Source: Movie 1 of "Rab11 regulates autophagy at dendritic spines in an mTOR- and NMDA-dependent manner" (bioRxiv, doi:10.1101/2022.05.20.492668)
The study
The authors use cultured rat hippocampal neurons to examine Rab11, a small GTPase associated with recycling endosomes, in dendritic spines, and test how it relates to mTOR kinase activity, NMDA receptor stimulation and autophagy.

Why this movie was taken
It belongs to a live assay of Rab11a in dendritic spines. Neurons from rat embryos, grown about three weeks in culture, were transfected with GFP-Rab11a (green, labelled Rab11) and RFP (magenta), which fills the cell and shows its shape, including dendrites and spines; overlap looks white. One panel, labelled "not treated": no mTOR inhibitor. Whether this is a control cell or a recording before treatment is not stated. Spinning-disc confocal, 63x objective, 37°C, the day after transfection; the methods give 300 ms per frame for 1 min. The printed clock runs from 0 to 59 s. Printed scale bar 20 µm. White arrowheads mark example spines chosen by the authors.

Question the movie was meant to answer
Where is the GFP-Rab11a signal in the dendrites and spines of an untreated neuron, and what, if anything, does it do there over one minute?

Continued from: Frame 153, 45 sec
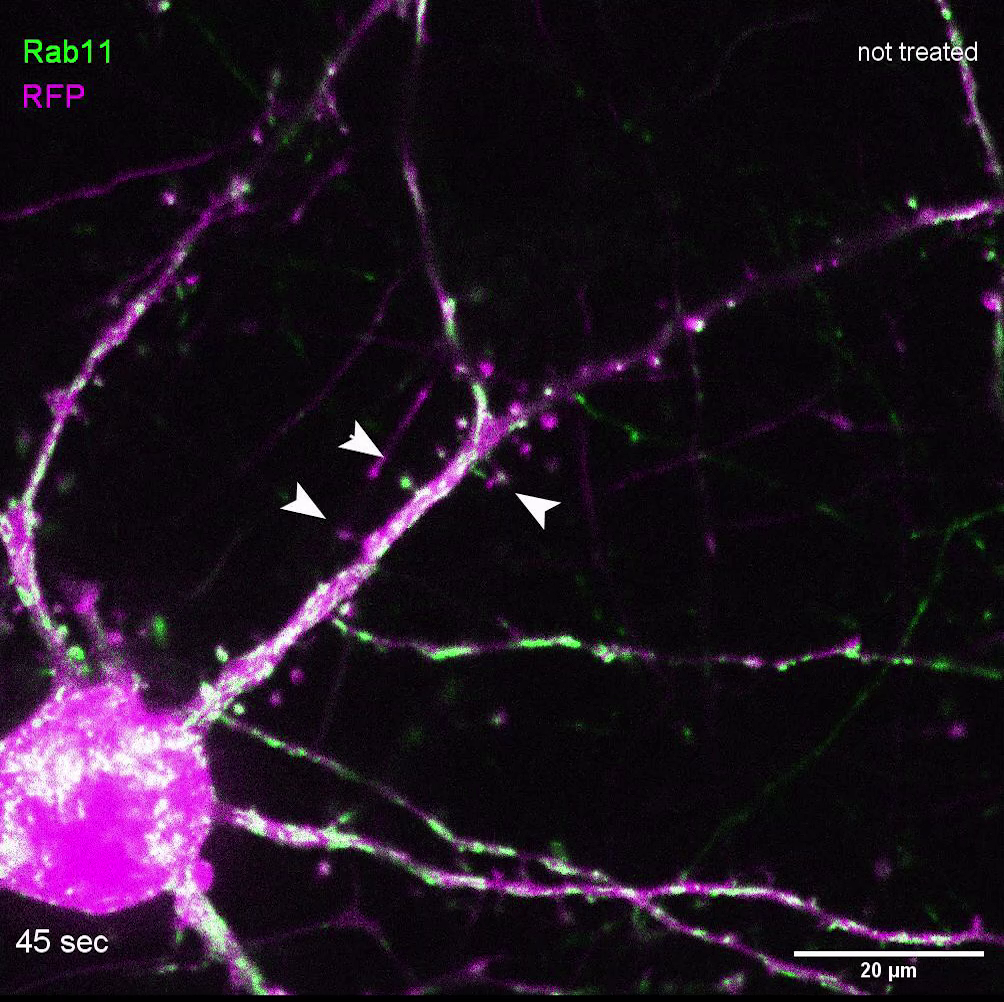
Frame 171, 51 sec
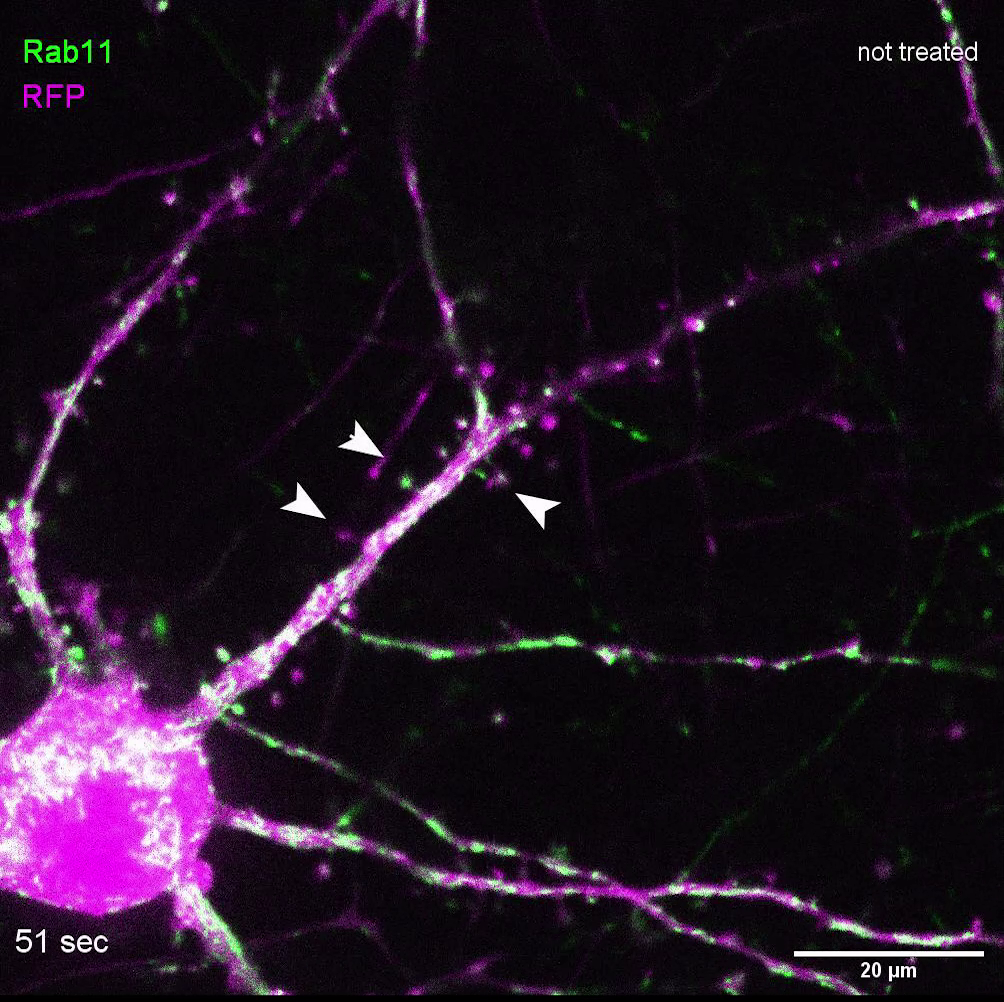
Recycling membrane now bridges the fork into both daughter branches, while the marked spines still take up no lasting pool. The continuous Rab11a stretch into the upper branch persists, and from about 46 s a second strand, roughly 10 µm long, runs along one edge of the parent shaft to the base of the other branch and is still there at 51 s. RFP shows the shafts intact. These are probably long recycling tubules or trains of carriers laid along microtubules that diverge at the branch point; their direction is unresolved. A compact patch farther up the upper branch weakens meanwhile.

In the thin RFP-poor process, the carrier that had paused runs about 2 µm outward within roughly a second, stops near 47 s, then sets off again at 50 s in the same direction. Runs at about 2 µm per second broken by a pause are what motor transport would produce.

In the protrusion near the soma, Rab11a is elongated at about 48–50 s and compact again by 51 s. In the first part of the thin side branch, separated patches join into a more continuous stretch by 51 s. Both marked spines on one side stay mainly RFP-filled, the opposite one keeps its dimmer pool beside the Rab11a rod in the thin protrusion, and the unmarked neighbour retains its Rab11a.

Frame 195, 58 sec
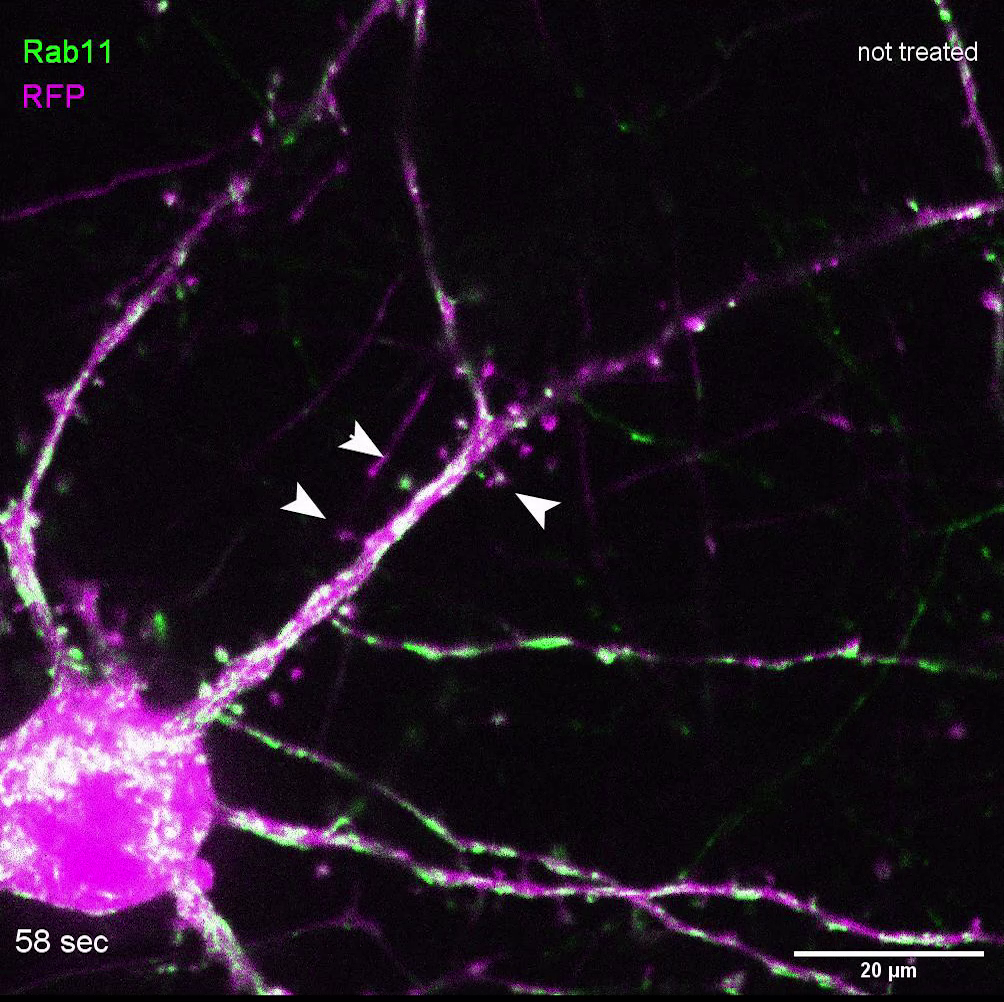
The recycling strands that bridged the fork break up as the minute ends, and no marked spine gains a lasting pool. The strand to the other branch thins near 54 s, is briefly restored at about 55 s, and is lost by 58 s, when the upper branch base has also narrowed, though it keeps Rab11a. Such bridges therefore lasted about ten seconds, probably as tubules retracted or carriers moved on.

In the thin RFP-poor process, the moving carrier reaches the stationary spot at about 52 s, a spot appears just beyond it by 53 s, and Rab11a then stays clustered there. Carriers evidently gather at this site, perhaps a presynaptic swelling. In the thin side branch, the stretch that was continuous at 51 s separates within a second, re-forms, then thickens again by 58 s beside a second patch that stays put, which favours local remodelling over sustained transport.

The protrusion near the soma keeps Rab11a while its signal shortens and re-extends. The thin protrusion beside the opposite marked spine holds Rab11a as a compact spot, that spine keeps its dimmer pool, and the unmarked neighbour still has Rab11a in its head.

Without mTOR inhibition, this neuron thus shows mobile shaft endosomes, long-lived Rab11a in some spines and brief visits or partial loss in others. Cargo delivery and any role for mTOR remain untested here.

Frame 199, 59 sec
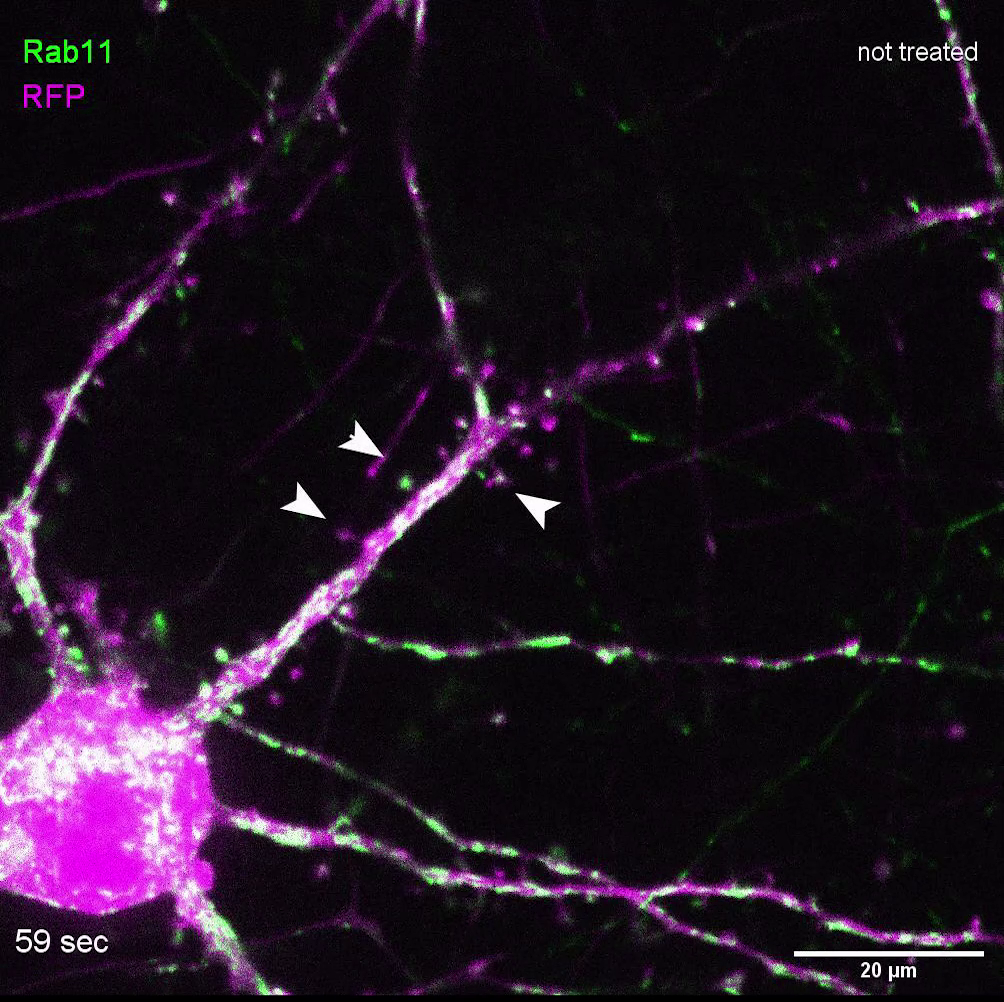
Recycling membrane keeps remodelling at the fork in this last second, while spine occupancy stays as it was. Rab11a at the upper branch base, narrowed at 58 s, again forms a short thick stretch by 59 s, with RFP showing the shaft little changed. The content of this site fluctuates within a second, probably as carriers pass or a tubule re-extends, although direction is unresolved and focus could contribute. The strand toward the other branch does not re-form.

Patches in the main shaft near the soma also shift in shape and spacing, whereas those in the thin side branch largely hold position. The two marked spines on one side remain mainly RFP-filled, the opposite one keeps its dimmer head pool, and the unmarked neighbour and the protrusion near the soma retain Rab11a. Shaft membrane thus remodels within a second, faster than most spines change their content here.

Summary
This hippocampal neuron keeps Rab11a-bearing membranes in its soma, dendrites and only some spines. In other work, Rab11 endosomes move on microtubules in dendrites, while myosin V helps bring them to synaptic membrane and myosin VI helps remove them (PMC6129582). Over 59 s, RFP shows nearly constant cell shape while Rab11a membranes regroup within seconds. At the main fork, continuous strands reach into both daughter branches from about 46 s, probably tubules or trains of carriers, and break up by 58 s.

Spines behave differently. The opposite marked spine starts with a compact Rab11a body, stretches it toward the shaft by 2 s, loses much of it abruptly at 8–9 s and keeps slightly under half to the end. The marked spine nearer the soma gains Rab11a at about 13–15 s and loses it through the neck during the 16th second; a carrier enters only the neck base at 28–29 s. The third marked spine stays mostly RFP-filled. An unmarked neighbour holds Rab11a throughout. A protrusion near the soma loses its signal at 14 s, regains it at 20–22 s and keeps a fluctuating pool. A thin protrusion beside the opposite spine gains Rab11a from about 40 s.

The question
Rab11a lies in a patchy somatic network, in elongated patches and puncta along dendrites, and in some spines. It moves and remodels quickly in shafts; spines show retention, a brief visit, partial loss or little signal. The movie answers location clearly at this resolution, and behaviour partly. The frame at 0 s shows uneven occupancy; 7–9 s shows the opposite spine's loss; 13–17 s shows the visit; 0, 18, 34, 51 and 59 s show the neighbour's retention. Carrier direction in thick shafts, focus and molecular turnover remain unresolved; distinct images are about 0.6 s apart, and RFP in the visited spine dims by about a third, so its late emptiness is weaker evidence. One cell with overexpressed Rab11a, without a cargo reporter or treated comparison, cannot show delivery or mTOR's role.

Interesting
1. The fork's branches share a supply unevenly: strands enter both bases together at 46–53 s, yet farther out the second branch holds mostly RFP with scattered spots. Branch points may sort recycling carriers. Confidence is low, because that branch may lie partly out of focus. Volumetric imaging and photoactivated Rab11a could test this.

2. Two thin processes differ. In an RFP-poor one near the fork, a carrier covers about 10 µm between 45 and 53 s in runs near 2 µm per second, and another goes out and back early on; the thin side branch has strong Rab11a that mostly remodels locally. Either could be an axon: Rab11b carriers move both ways in cultured hippocampal axons (PMC4031619), though Rab11 is reported to be excluded from mature central axons (PMC5702059). The motion is clear, the identities guesses. Ankyrin-G and MAP2 staining would decide.

3. Neighbouring spines keep Rab11a for very different times, despite sharing a shaft. Local actin, the balance of myosin V and VI, or synaptic activity might set residence. The difference is clear, the cause unknown. Dual imaging of Rab11a with calcium or actin, acute myosin inhibition and FRAP of resident pools could separate these.

